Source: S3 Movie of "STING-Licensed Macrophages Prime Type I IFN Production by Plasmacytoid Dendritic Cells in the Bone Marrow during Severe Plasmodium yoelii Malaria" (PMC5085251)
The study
The authors infect mice with the lethal Plasmodium yoelii 17X YM strain (red blood cell stage) and ask which immune cells make type I interferon, in which tissues, and what controls this.

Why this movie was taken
To watch interferon-β reporter cells and macrophages together in living tissue. It is a montage of intravital two-photon time-lapse clips from the tibia bone marrow of anaesthetised Ifnb-Yfp+/+ mice, 36 hours after infection. Green: YFP driven by the IFNβ promoter; the caption calls these cells plasmacytoid dendritic cells (pDCs). Red: CD169+ cells (macrophages), labelled by intravenous PE-conjugated anti-CD169 antibody, given 16 h before imaging in the authors' protocol. Blue: bone, according to the opening title card. There is no uninfected control in the caption for this movie. The last clip carries a 40 µm scale bar and a running clock, reading about 11 min 16 s in the last frame; whether the clock restarts for each clip, and the frame interval for this movie, are not stated.

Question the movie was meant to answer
How do IFNβ-YFP+ cells behave in the bone marrow of infected mice, in shape, movement and position relative to CD169+ cells?

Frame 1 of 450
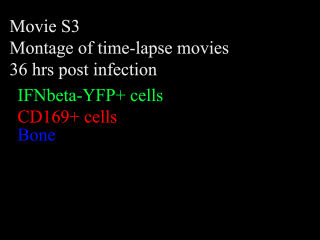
The bone marrow of a mouse 36 hours into a lethal *Plasmodium yoelii* YM infection is the system here, though this opening card names only the time point and the three labels, so no cell can be judged yet. Plasmacytoid dendritic cells (pDCs) develop in the marrow and, in other work, sense nucleic acids through endosomal TLR7 and TLR9, which signal via MyD88 and IRF7 to switch on type I interferon genes. YFP reports that the IFNβ promoter has been active; because the protein is stable, it marks a cell's recent history as well as its present transcription, and it does not measure secreted interferon. The CD169+ macrophages are resident, branched cells that, in healthy marrow, support erythroblasts, help retain stem cells and take up blood-borne material, which would probably include infected red cells or their debris. Bone marks the edge of the marrow space.

The clips can show whether reporter-positive cells crawl, round up or linger beside macrophages. Resting pDCs are typically round, so elongation or sustained contact would be informative, but contact alone would not prove that macrophages activate them, and without an uninfected control, infection-induced change cannot be isolated.

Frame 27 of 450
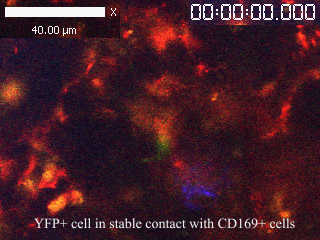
In this patch of marrow, a cell that has switched on the IFNβ promoter sits directly against a CD169+ macrophage. Its faint YFP body, roughly 6 by 10 µm, merges on one side with CD169 signal, and a short, thin extension reaches from the other, so this pDC is not simply round. An irregular shape would fit a cell that is crawling, probing or adhering; one image cannot say which. Bone lies some 15 µm away, placing the pair near a bone surface.

The macrophages form a broken mesh of bodies and slender processes around dark spaces, probably packed with unlabelled blood-forming cells or crossed by vessels. Any cell moving here would therefore meet macrophages often. Some rounder cells carry both signals, which could be autofluorescence, overlap in depth or engulfed material, so they are not clearly pDCs.

The clock reads zero: the caption's "stable contact" still has to be shown over time.

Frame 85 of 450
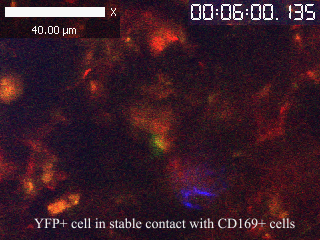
Over six minutes this IFNβ-YFP+ cell stays against its CD169+ neighbour, so the contact is sustained rather than a passing touch. Its body shifts by about 2 µm relative to the surrounding tissue, which itself drifts by only about 1 µm; in uninfected marrow, pDCs crawl at about 7 µm per minute (PMC9648966). The cell is not inert: its YFP-rich part moves from the macrophage's tip toward one flank, and a thin process about 7 µm long stands on its free side for most of this time. The process is still traceable at 5:44, so its absence from single time points, including six minutes, is probably dim signal rather than retraction.

Adhesion, perhaps through integrins, probably holds the cell, but confinement in packed marrow would look similar. The macrophages keep their positions. Their slowly fading CD169 signal more likely reflects PE bleaching and a focus shift, since bone sharpens meanwhile, than process retraction. What passes between the two cells, if anything, is not shown.

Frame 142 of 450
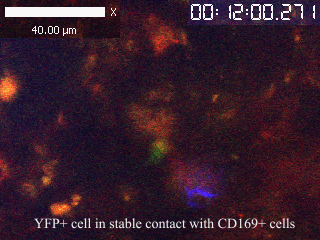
The IFNβ-YFP+ cell remains anchored to the same CD169+ macrophage for a full twelve minutes, so arrest, not slow transit, now looks the better description. The main change is on its free side. The thin process, still about 7 µm long at 8:05, has swung by some 20° since the start; within about the next half minute it gives way to a broad taper pointing the same way, which is still there at 12 minutes. The YFP-rich part also settles about 2 µm farther out. A real process therefore seems to thicken as cytoplasm moves into it, probably through actin remodelling, while the attachment holds.

YFP takes tens of minutes or more to be made and mature, so this cell switched on the promoter before the clip began. The contact could have triggered that, be sustaining it, or follow it.

Macrophage bodies stay put; their thin processes keep dimming slowly, consistent with bleaching and focus drift.

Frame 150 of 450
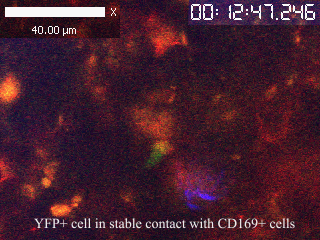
The IFNβ-YFP+ cell keeps both its attachment to the CD169+ macrophage and its tapered free side through 12:47. The taper reaches only about 1 µm farther than at twelve minutes, within its scatter over the preceding minutes, so no new protrusion is established here. The shape made some four minutes ago is being held, and the body does not migrate. That fits an anchored pDC with a stable, broad process better than one that repeatedly throws out thin ones.

Thin CD169+ processes also become clearer, including an arc around a dark space. CD169 signal rises across the whole field between two successive time points while YFP and bone barely change, so this is probably a change in detection, neither macrophages extending processes nor a refocus. The reappearing processes were therefore probably there all along, which makes bleaching the simpler reading of their earlier dimming.

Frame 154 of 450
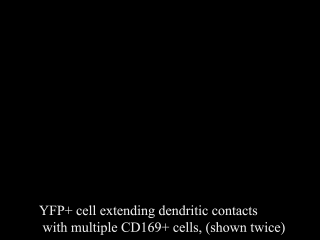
No cell is visible here: the first clip has ended, so the anchored IFNβ-YFP+ cell was last seen still touching its CD169+ macrophage at 12:47, and when or whether it let go is unknown.

The card says that the next IFNβ-YFP+ cell extends dendritic contacts to several CD169+ cells, which still has to be seen. In other work, activated pDCs can change from round to dendritic, with actin driving process growth. Such processes would let one nearly stationary cell sample several macrophages at once, and perhaps exchange adhesion or activating signals with each. Convincing evidence would be a YFP-filled process that grows from the cell body, reaches a CD169+ surface and stays there while the body holds its place. Overlap in depth, or a macrophage process reaching the pDC instead, could look similar. Because the clip is shown twice, its second showing will be the same event, not a second example.

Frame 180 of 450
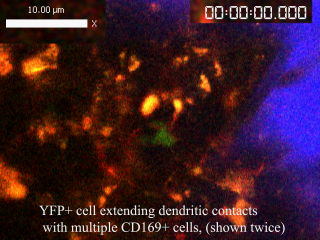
In a second patch of marrow, an IFNβ-YFP+ cell sits among several CD169+ neighbours and already has an angular, branched outline. Its dim YFP tapers toward two bright CD169+ bodies and also spreads faintly in the opposite direction from bone, which lies roughly 10 µm away. This shape fits a pDC with actin-supported processes rather than a round, resting one, but the clock reads zero, so no extension has yet been seen.

Contact is not settled either. One CD169+ body sends a thin process down to within about 1 µm of the YFP+ cell, so the macrophage may be doing some of the reaching. By the scale bar, the YFP-filled part is only about 4 µm across, small for a whole pDC. The optical plane probably cuts part of the cell, or its thin edges are too dim to detect, so true contacts could be hidden.

Many compact fragments carry both signals and are probably macrophage parts or autofluorescent material, not additional pDCs.

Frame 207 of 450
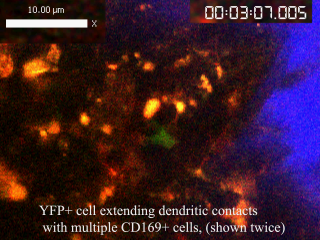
The IFNβ-YFP+ cell holds its position for three minutes without growing a clear new process, so what the clip shows so far is a stationary, branched pDC rather than active extension. It shifts by well under 1 µm, together with its neighbours. Its angular corners flicker, and one keeps pointing toward the oval CD169+ body. The thin process from the second CD169+ body reaches the YFP+ cell's edge until about 1:20; from 1:47 its last micrometre is no longer detectable and the rest is dimmer. The macrophage may have drawn this contact back, or the process may have tilted out of view.

The macrophage side is livelier. Away from the pDC, several 1-2 µm CD169+ fragments slide by 1-2 µm and change from loops or loose clusters to compact spots, while the larger bodies stay put. CD169 is endocytic and the antibody probably went in about 16 hours earlier, so these may be endosomes or phagosomes moving inside resident macrophages; ruffling processes crossing the optical plane could look similar. The "bodies" beside the pDC, only 2-3 µm long, may likewise be compartments or slices, so I called them bodies too readily.

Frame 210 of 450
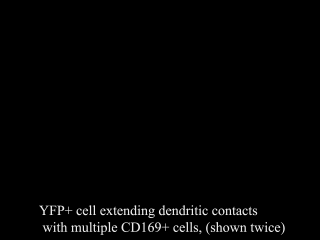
No cell is visible on this card, so the IFNβ-YFP+ cell was last seen at 3:07, still in place and still branched among its CD169+ neighbours. Whether any of those associations later broke is unknown.

Three minutes would be long enough to see fast actin-driven remodelling: the cell in the first clip turned a thin process into a broad taper within about half a minute. The lack of a comparable change here suggests that this cell's processes formed before the clip, or that they change slowly or outside the optical plane. It may therefore be holding a dendritic shape rather than building one. One YFP+ corner ended close to the oval CD169+ structure, but a gap of about 1 µm or less is near what two-photon imaging can resolve, especially in depth. Close apposition to more than one CD169+ structure is supported; membrane contact, and whether those structures belong to separate macrophages, is not.

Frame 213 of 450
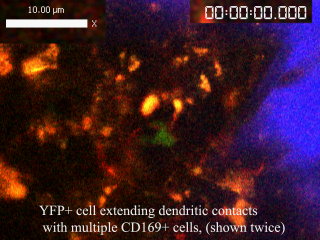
This is the same IFNβ-YFP+ cell back at clock zero, so the replay adds no second example and no new time; nothing has retracted or reset. It does show again that the pDC already had its angular, branched outline before recording began, with one corner pointing toward the oval CD169+ structure and faint YFP trailing the opposite way from bone. Whatever actin remodelling built that shape happened earlier, perhaps during activation, though a pDC squeezed between unlabelled marrow cells could look just as angular.

At this moment, a gap of roughly 1-2 µm still separates the YFP+ corner from the oval structure, while the thin CD169+ process from the second structure comes closer to the YFP+ cell. Apposition at the start may therefore owe as much to macrophage reach as to pDC extension. Any narrowing of the first gap would have to exceed the flicker of this dim edge to count as growth.

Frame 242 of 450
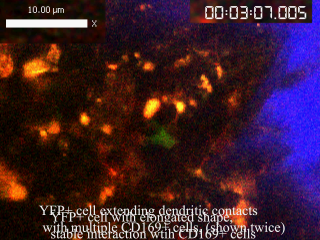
The replay settles the test set at its start: the IFNβ-YFP+ pDC does not visibly close the remaining gap to the oval CD169+ structure. Its nearest corner rises and falls by a few tenths of a µm, no more than this dim edge flickers, and the body stays put. The thin CD169+ process above it is clearest around one minute, reaching the cell's edge, then faint at 3:07. The cell is therefore holding a branched shape among its neighbours; active extension is not shown.

The CD169+ fragments away from the pDC do rearrange. One loop opens, breaks up and condenses within about 80 seconds, ending nearly 2 µm closer to bone, while a nearby spot moves a similar distance the other way. Opposite directions exclude simple drift. Their net pace, about 0.5 µm per minute, is slow for sustained vesicle transport along microtubules, so ruffling macrophage edges or intermittently moving endosomes both remain plausible. Either way, the macrophages appear locally active while this pDC stays nearly still.

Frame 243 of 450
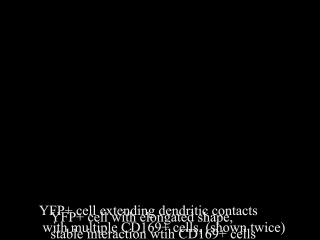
No cell is visible on this card, so the branched IFNβ-YFP+ pDC was last seen at 3:07, still in place beside its CD169+ neighbours. The two cells so far share low displacement but differ in shape: one kept a single attachment and probably probed from its free end, while the other held a branched outline. As selected examples, they cannot say how common either behaviour is.

The new wording, laid over the old caption, probably announces a cell with an elongated shape and a stable interaction with CD169+ cells. Elongation alone is ambiguous. A crawling leukocyte lengthens behind an actin-rich front, with myosin pulling up its rear, and its whole body advances. A cell stretched along a macrophage by adhesion, or squeezed between marrow cells, can be just as long yet stay put. Arrest would be supported if its body kept its place against the same CD169+ surfaces for many minutes.

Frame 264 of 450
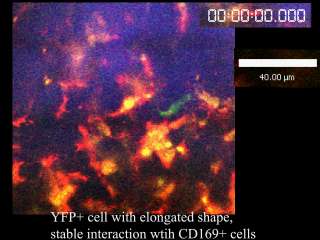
The IFNβ-YFP+ cell in this third patch of marrow is stretched into a thin, slightly bent strip about 18 µm long and 3 µm wide, far from the round form of a resting pDC. It carries YFP without evident CD169 signal, so its identity as a separate reporter cell is clearer than in the earlier clips. It lies at the blurred edge of the bone signal, between CD169+ macrophages. Crawling, spreading along an unseen vessel wall or squeezing between unlabelled cells could all produce this shape, and at clock zero none can be chosen.

Contact is not yet evident: gaps of roughly 4-5 µm separate the strip from the large branched macrophage on its marrow side and from the CD169+ structure beyond its far tip. Dim processes or contacts at another depth could bridge them.

That macrophage holds several rounded bodies bright in both channels, probably autofluorescent or ingested material rather than IFNβ reporter activity.

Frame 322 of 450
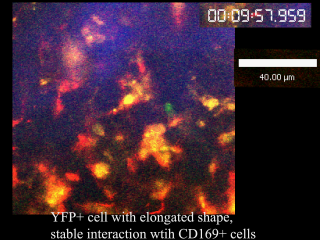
The IFNβ-YFP+ cell remodels its body without migrating away. Its 18 µm strip draws in to a crescent roughly half as long by 1:44, becomes compact by three minutes, then lengthens to about 13 µm by 4:46, nearly at right angles to its first axis. Its visible centre shifts by about 6 µm and comes back, so actin protrusion and myosin-driven contraction around a held region are likely. Bone signal falls by about a third meanwhile, so depth drift contributes, but the main macrophage outlines barely change between time points while the pDC's does. By eight minutes only a patch about 4-5 µm wide remains; the cell has probably turned or moved partly out of view.

The cell withdraws from the CD169+ structure beyond its original far tip, leaving a gap of about 15 µm, but keeps one side within a few µm of an arm of the large marrow-side macrophage. Membrane contact is not resolved.

A small body bright in both channels, about 3 µm across, then passes close beside the pDC. Between 7:48 and 9:06 it travels about 7 µm toward that macrophage, then is lost to view. At 5-6 µm per minute it fits cargo or granules in a crawling cell, not free blood flow; any exchange with the pDC is not shown.

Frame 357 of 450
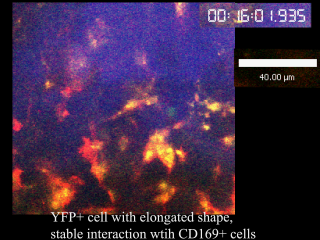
The IFNβ-YFP+ cell stays beside the same arm of the large CD169+ macrophage for another six minutes, without stretching out again. Its visible part remains a compact patch that shifts by 2-3 µm, in roughly the same direction as that arm and not much farther, so tissue drift explains most of the shift. A faint tail points toward the arm near 10-11 minutes but is not sustained, and a gap of a few µm persists. The pDC is therefore retained nearby, without resolved contact.

Its YFP is barely visible by 16:01. Bone signal spreads into the marrow meanwhile, and a branched macrophage nearer bone flattens into a strip, so the optical plane has probably shifted toward bone, leaving much of the pDC outside it. Bleaching could add to this; such stable YFP cannot report promoter shut-off this quickly.

A star-shaped CD169+ body, a rounded one and a thin process now look joined across about 30 µm. Structures that looked separate may thus be slices of one branched macrophage, or of touching neighbours.

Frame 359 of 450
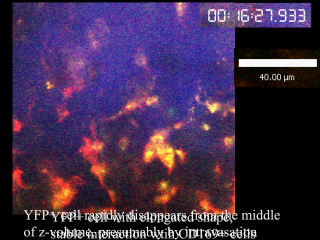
The IFNβ-YFP+ cell stays put for another 26 seconds, still a barely detectable patch a few µm from the same arm of the large CD169+ macrophage. This clip therefore ends in retention nearby, with no visible departure. A thin, beaded process now seems to link that arm with CD169+ fragments nearer bone, roughly 10 µm from the pDC. It could be newly extended, but macrophage processes here have flickered in and out of view, so one appearance is not clear growth.

The incoming caption, probably for the next cell, speaks of a z-volume. My earlier "optical plane" may thus have been a stack several µm deep, making slips out of focus a weaker explanation unless a single slice is shown. It proposes intravasation, in which a leukocyte squeezes through sinusoidal endothelium and blood flow sweeps it away. Rapid loss would fit, but no vessel marker is listed, so vessel entry would remain an inference.

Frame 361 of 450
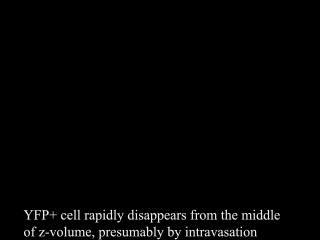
No cell is visible here: the third IFNβ-YFP+ pDC was last seen at 16:27, faint but still near its CD169+ macrophage, and the card, now alone, announces a cell that vanishes from the middle of the imaged depth.

In other work, loss of CCR2, or of the factor that maintains CCR2 and CCR5 on pDCs, keeps these cells in the marrow (PMC4513281). In this same infection, STING signalling in CD169+ macrophages is needed for pDCs to leave (PMC9648966). A departing cell would squeeze through thin sinusoidal endothelium over minutes, then be carried off by flow within seconds. The expected sign is therefore a cell that perhaps narrows first, then disappears between neighbouring time points while the CD169+ macrophages around it stay put and equally bright. The third cell's slow dimming as bone signal spread does not fit that pattern.

Starting mid-depth would make a slip out of the volume less likely. Membrane rupture could also abolish YFP abruptly, and "presumably" marks intravasation as the authors' inference.

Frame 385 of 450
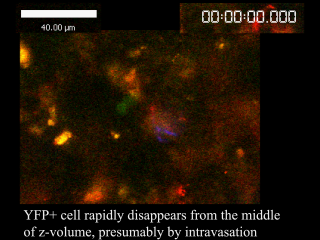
The first clip's IFNβ-YFP+ cell is very probably the one shown here, not a fourth cell. The same wedge-shaped CD169+ structure, bone fragment, paired bright bodies and small body in the dark area return in the same arrangement, with a YFP+ cell at the same macrophage tip. The fine CD169+ meshwork that faded in the first clip is hardly visible, so this recording probably came later, after an unknown gap.

The cell is now polarised: a rounded part about 6 µm across carries most of its YFP, and a narrower part brings its length to about 12 µm. The narrow part stays at the macrophage tip, while the rounded part lies on the side where the taper pointed, so the cell seems to have moved more of its body away from the macrophage. It could still be held by its narrow end, or be letting go.

The rounded part faces a dark area roughly 30 µm wide, about 20 µm from the brightest bone. This could be a sinusoid, which would put an exit route beside the cell, but packed unlabelled marrow cells would look just as dark. The clock reads zero, so neither release nor vessel entry has been seen.

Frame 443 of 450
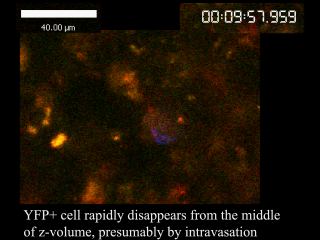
The IFNβ-YFP+ cell leaves view in stages, not in one step. Its rounded part dims from 0:52 and is gone by about 1:44, when roughly a third of its YFP remains. The rest shrinks against the tip of the CD169+ structure, is last traceable at 3:54, and nothing is detectable from 4:20 to 9:58. The centre of its YFP shifts about 4 µm toward the tip on the way, so the pDC seems to draw in toward the macrophage before it is lost.

Squeezing through sinusoidal endothelium could take these minutes, with flow removing the cell at the end. However, the last YFP lies away from the dark area, so exit into that space is not supported; a vessel at another depth is possible. Crawling deeper behind the macrophage would look similar. Engulfment is less likely: the tip gains no lasting signal in the YFP channel, though acidity would quench YFP.

That tip still gives signal in both channels once the pDC is gone, so overlap there was partly the macrophage's own signal and does not by itself prove contact. The small body in the dark area dims over the same four minutes, suggesting some depth drift, but it recovers while the pDC does not. Departure is likely; intravasation remains an inference.

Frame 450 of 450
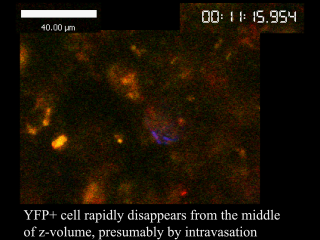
The IFNβ-YFP+ pDC does not return: the tip of the CD169+ structure where it was last seen stays free of its YFP through 11:16, about seven minutes after it was lost. That structure and the brightest dual-signal body persist, shifting by only about 1 µm. Lasting departure is therefore better supported, but the route remains unseen.

Not everything left behind is inert. One small dual-signal body in the dark area advances steadily by about 1-1.5 µm relative to its neighbours as its bright part becomes more compact, perhaps a granule or phagosome moving inside an unlabelled or dim cell. Its persistence in the dark area argues against that whole area being a freely flowing vessel.

The clips probably show three IFNβ-YFP+ cells, not four, since this cell matches the first clip's. One pDC may thus have stayed at a macrophage tip for at least 12:47, then left: arrest here need not be permanent. All three stayed near CD169+ macrophages while in view, which would suit prolonged local signalling, but what is exchanged, and whether infection caused this behaviour, remains untested here.

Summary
In infected marrow, cells that have activated the IFNβ promoter, called pDCs by the authors, lie among resident CD169+ macrophages. YFP records past promoter activity, not current interferon secretion. The clock restarts with each clip. The first and last clips show the same patch of marrow and very probably the same pDC, so the montage follows three cells, not four. The first pDC stayed at one macrophage tip until 12:47, moving about 2 µm; its thin free process gave way to a broad taper at about 8:05-8:40. In the last clip, probably recorded later, it drew in toward that tip, was last traceable at 3:54 and had not returned by 11:16. The second held a branched outline beside several CD169+ structures until 3:07, without clear new growth; its replay is identical. The third began as an 18 µm strip, became compact by about 3:00, lengthened on another axis by 4:46, then stayed as a fading patch near one macrophage arm until 16:27. The larger macrophage bodies stayed put. Slow displacement near macrophages would suit prolonged local signalling, but no signal was measured.

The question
The movie answers partly. IFNβ-YFP+ cells varied from compact to branched or elongated, and stayed within several µm of one place while in view. Sustained association with a CD169+ cell is best supported in the first clip (frames 27-150). The second shows apposition to several CD169+ structures, but not active extension (180-242). The third shows shape change and retention nearby, with a gap of a few µm (264-359). The last shows lasting disappearance (385-450), but intravasation is inferred because no vessel is marked. Three selected cells and no uninfected IFNβ-YFP film leave frequency, infection dependence and the effect of contact unanswered. The authors' companion film of naive marrow, with a different pDC reporter, also shows a pDC held at a macrophage for much of a clip, so such contact is not unique to infection. Later work measured the shift across many cells: infection slowed pDCs from about 7 to 5 µm per minute and lengthened their contacts with CD169+ macrophages from about 2 to 16 min (PMC9648966).

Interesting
1. The third pDC reorganised its long axis while its centre stayed within about 6 µm. Its outline changed far more between time points than those of the main macrophages, which favours real remodelling by actin and myosin. Confidence is moderate, since bone signal shows depth drift from the start. Full z-stacks with a membrane label, then integrin or myosin blockade, would test this.

2. Many CD169+ cells also give signal in the YFP channel, including the tip that held the first pDC, which still does so after the pDC is gone. Overlap of the two signals is therefore weak evidence of contact. Autofluorescence, PE spillover, ingested material or promoter activity in macrophages could cause it. Unstained and YFP-negative infected mice, spectral imaging, and *Ifnb1* RNA from sorted macrophages would separate these.

3. One pDC probably went from arrest at a macrophage to departure from it, its last YFP lying at the macrophage tip and away from the dark area. In this infection, macrophage STING signalling is needed for pDC exit (PMC9648966), so release may be instructed locally; that is a guess here. Deeper crawling or engulfment could look similar. Vessel dye, a pH-resistant second label and one continuous, faster recording would test the sequence and route.

